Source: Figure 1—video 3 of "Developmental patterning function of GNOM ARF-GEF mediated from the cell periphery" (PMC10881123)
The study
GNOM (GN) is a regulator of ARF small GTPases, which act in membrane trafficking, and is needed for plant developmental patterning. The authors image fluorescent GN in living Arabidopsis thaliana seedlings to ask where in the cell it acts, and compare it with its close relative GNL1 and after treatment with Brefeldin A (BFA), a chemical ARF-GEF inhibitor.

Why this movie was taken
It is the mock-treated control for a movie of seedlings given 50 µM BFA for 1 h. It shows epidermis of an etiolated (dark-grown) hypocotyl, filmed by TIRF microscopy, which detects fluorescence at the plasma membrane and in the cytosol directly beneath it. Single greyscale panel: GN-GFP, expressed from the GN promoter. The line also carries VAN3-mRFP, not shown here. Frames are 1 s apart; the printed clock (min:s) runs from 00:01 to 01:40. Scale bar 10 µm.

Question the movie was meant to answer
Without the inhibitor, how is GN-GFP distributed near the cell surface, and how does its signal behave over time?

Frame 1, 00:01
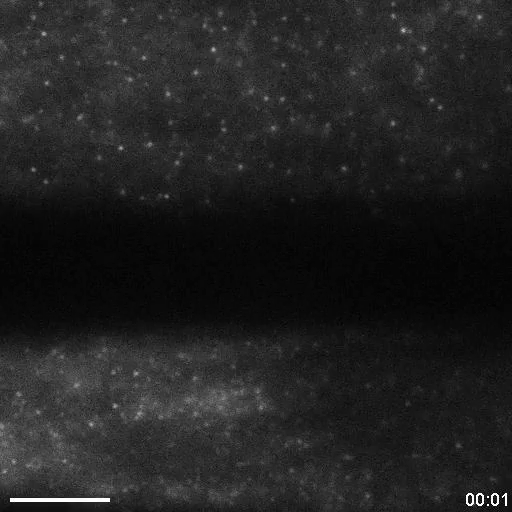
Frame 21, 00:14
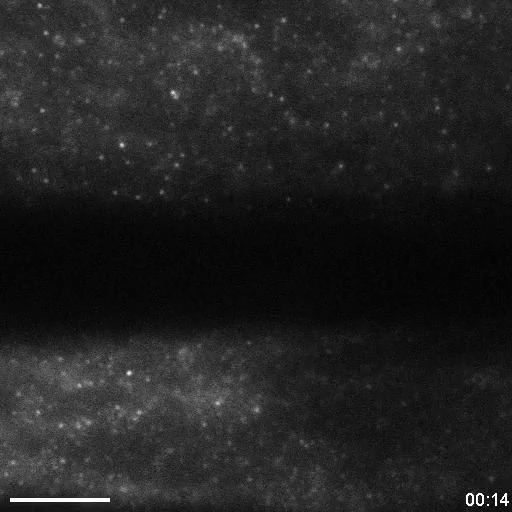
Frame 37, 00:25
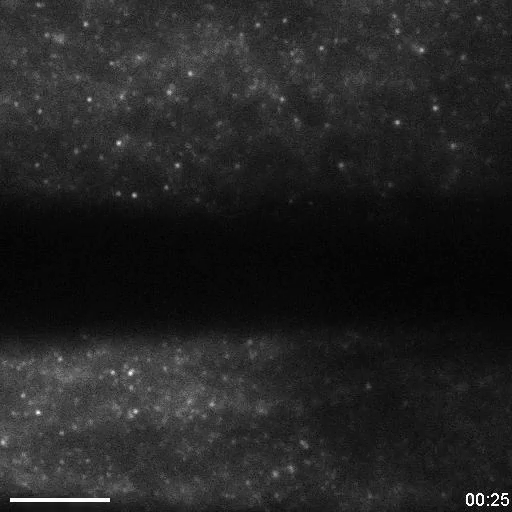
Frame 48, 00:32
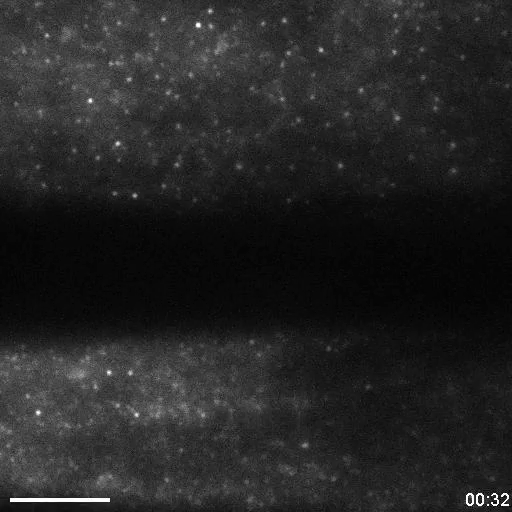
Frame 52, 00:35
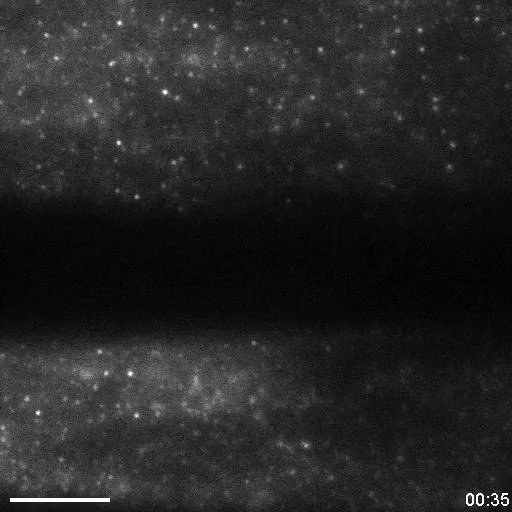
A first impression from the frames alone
GN reuses the same surface positions after long gaps, and some places are reused at high brightness. Seen in frames: one place near the top of the upper cell carries one of that cell's brightest puncta at about 31-35 s, again at 79-80 s and again at 94-100 s, with a companion about 1-2 µm away on some visits. A margin site is bright at about 23-48 s, is hard to find in most sheets between, and is back within a few tenths of a micrometre at 96-100 s. The left member of the lower cell's close (about 1 µm) pair, treated in the notes as a feature of 69-91 s, lies where a punctum already sits at 1-15 s and again at 40-51 s. Inference: the cortex holds lasting 'addresses' that load GN repeatedly, perhaps each with its own capacity, instead of GN landing at random. A structure that stays but drops below detection would look the same.

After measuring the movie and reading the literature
GN spots dim and relight in place
At two of three places where a bright GNOM spot seemed to come and go on the plant cell surface, one lasting spot was only changing in brightness, while at the third the signal twice vanished for 5 to 8 seconds and came back in the same place.

No second marker from this cell is available, so whether a structure remains when GN is dark is untested. What follows is about the GN signal alone.

GNOM (GN) sits in sparse bright puncta at the surface of hypocotyl cells. The first reader saw places that light up, dim and light up again, and suggested lasting addresses that reload.

Three named places were checked on the 100 unique frames after drift correction. Two never empty: the top site flares repeatedly but is detected in 97 of 100 frames and draws one line; the margin site dims at 49-57 s but is detected in 99. Sparse frames made a fluctuating spot look like visits. The third, the left member of the lower pair, has no measurable signal at 23-30 s and 52-56 s, and comes back within about 0.08 µm.

Across this movie, return to the same place beats chance: after at least 4 s of darkness over 0.45 µm, 11 of 23 sites relight within 30 s, against 2-9% at positions 0.7-2.5 µm away (similar). The 14 cleanest gaps last 6-10 s. Beyond 10 s dark there are 0 of 1 or 1 of 3 returns, so long gaps are not established.

Whether sites empty is mixed. With a loose dark level, averages of 14 gaps keep about a quarter of the signal, and 10 of 14 relighting sites hold more than 90% of control positions. With a strict level, 19 of 38 sites relight yet the mean residual equals control, and the one gap of at least 10 s dark throughout shows none. Wandering explains part of this: with a small dark window the exact centre is no better than 0.3 µm away. The favoured account, a persistent structure of varying brightness, is therefore about 60% likely for most returns. Whole-field focus is unlikely, since neighbours do not dim together; local axial movement is open. Site-specific brightness is not supported.

Return above control also appears in one root GN-GFP and one root GNfwr-GFP movie, and is weak in one BFA and one CLC2 movie.

The source reports stable puncta often outlasting 100 s. Its Fig 1D mock kymograph appears to be this movie's upper strip, drawing the top pair unbroken and a neighbour that stops at about 66 s and resumes at about 75 s in place. The behaviour is plotted there, uncommented in the passages read. What is new is the counting, and one site that goes dark twice; its cause is unknown.

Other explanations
(a) Places that empty of GN and reload. For: lower-pair left site, twice; no residual in the strict set; clean breaks in several of 8 kymographs. Against: gaps are short, 10 of 14 keep dim signal in the looser set. About 25% as the main mode; more likely than not for at least one site.
(b) Local axial movement or TIRF field change near an unchanged structure. For: spot brightness follows a surrounding ring weakly (mean rho 0.21±0.04, 48 tracks), and the ring is lower in both dark gaps of the lower pair (69 and 66, against 73-76 in adjoining lit periods). Against: neighbouring puncta do not fluctuate together (mean rho -0.15 to 0.04 by distance; only 5 pairs nearer than 2 µm), which argues against whole-field focus. Local axial movement stays open, about 35% as a contributor.
(c) Wandering, or another punctum drifting in. For: with only 0.23 µm required dark for 6 s, the exact centre (6/29, 21%) is no better than 0.3 µm away (26%). Against: the 0.45 µm criterion, 11/23. About 20% of returns.
(d) Chance landing: 1-11% in shifted controls of this movie at 0.7 µm or more in the wide-dark tests, against 33-48%, so not the main cause; a few of the returns are expected by chance.
(e) Duplicate frames, bleaching, saturation, hot pixels: duplicates removed, mean brightness did not fall, saturated fraction 0.2% including scale bar and clock, puncta wander. Rejected.

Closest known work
Nearest opened: PMC10881123 (the source). Same: stable, slowly wandering GN puncta, probably the same puncta in Fig 1D. Left as new: the count of returns against shifted controls, the brightness range, and that one site goes fully dark twice; all modest extensions.
PMC5401915 (opened, keyword passages only): lifetimes of plant endocytic puncta; no matching passage on reuse of sites.
Seen as search abstracts only: PMC7615741 (TPLATE condensates that nucleate on the membrane and recruit endocytic proteins), PMC5100027 (plant ER-plasma membrane contact sites), PMC8748900 (GNOM with PRAF/RLD in polarity). These are leads, not tests. Four searches showed no title or abstract opening about GN puncta relighting.

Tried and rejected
Raw recurrence-versus-lag map: cannot separate staying from returning. Tight 0.23 µm dark criterion: mixes in wandering. Brightness correlation across gaps: not significant. Correlation with a smoothed background gave 0.51, but that image includes the spot; a true ring gave 0.21. Whole-field focus: no shared fluctuation. One multi-movie run returned nothing and was redone in checks.

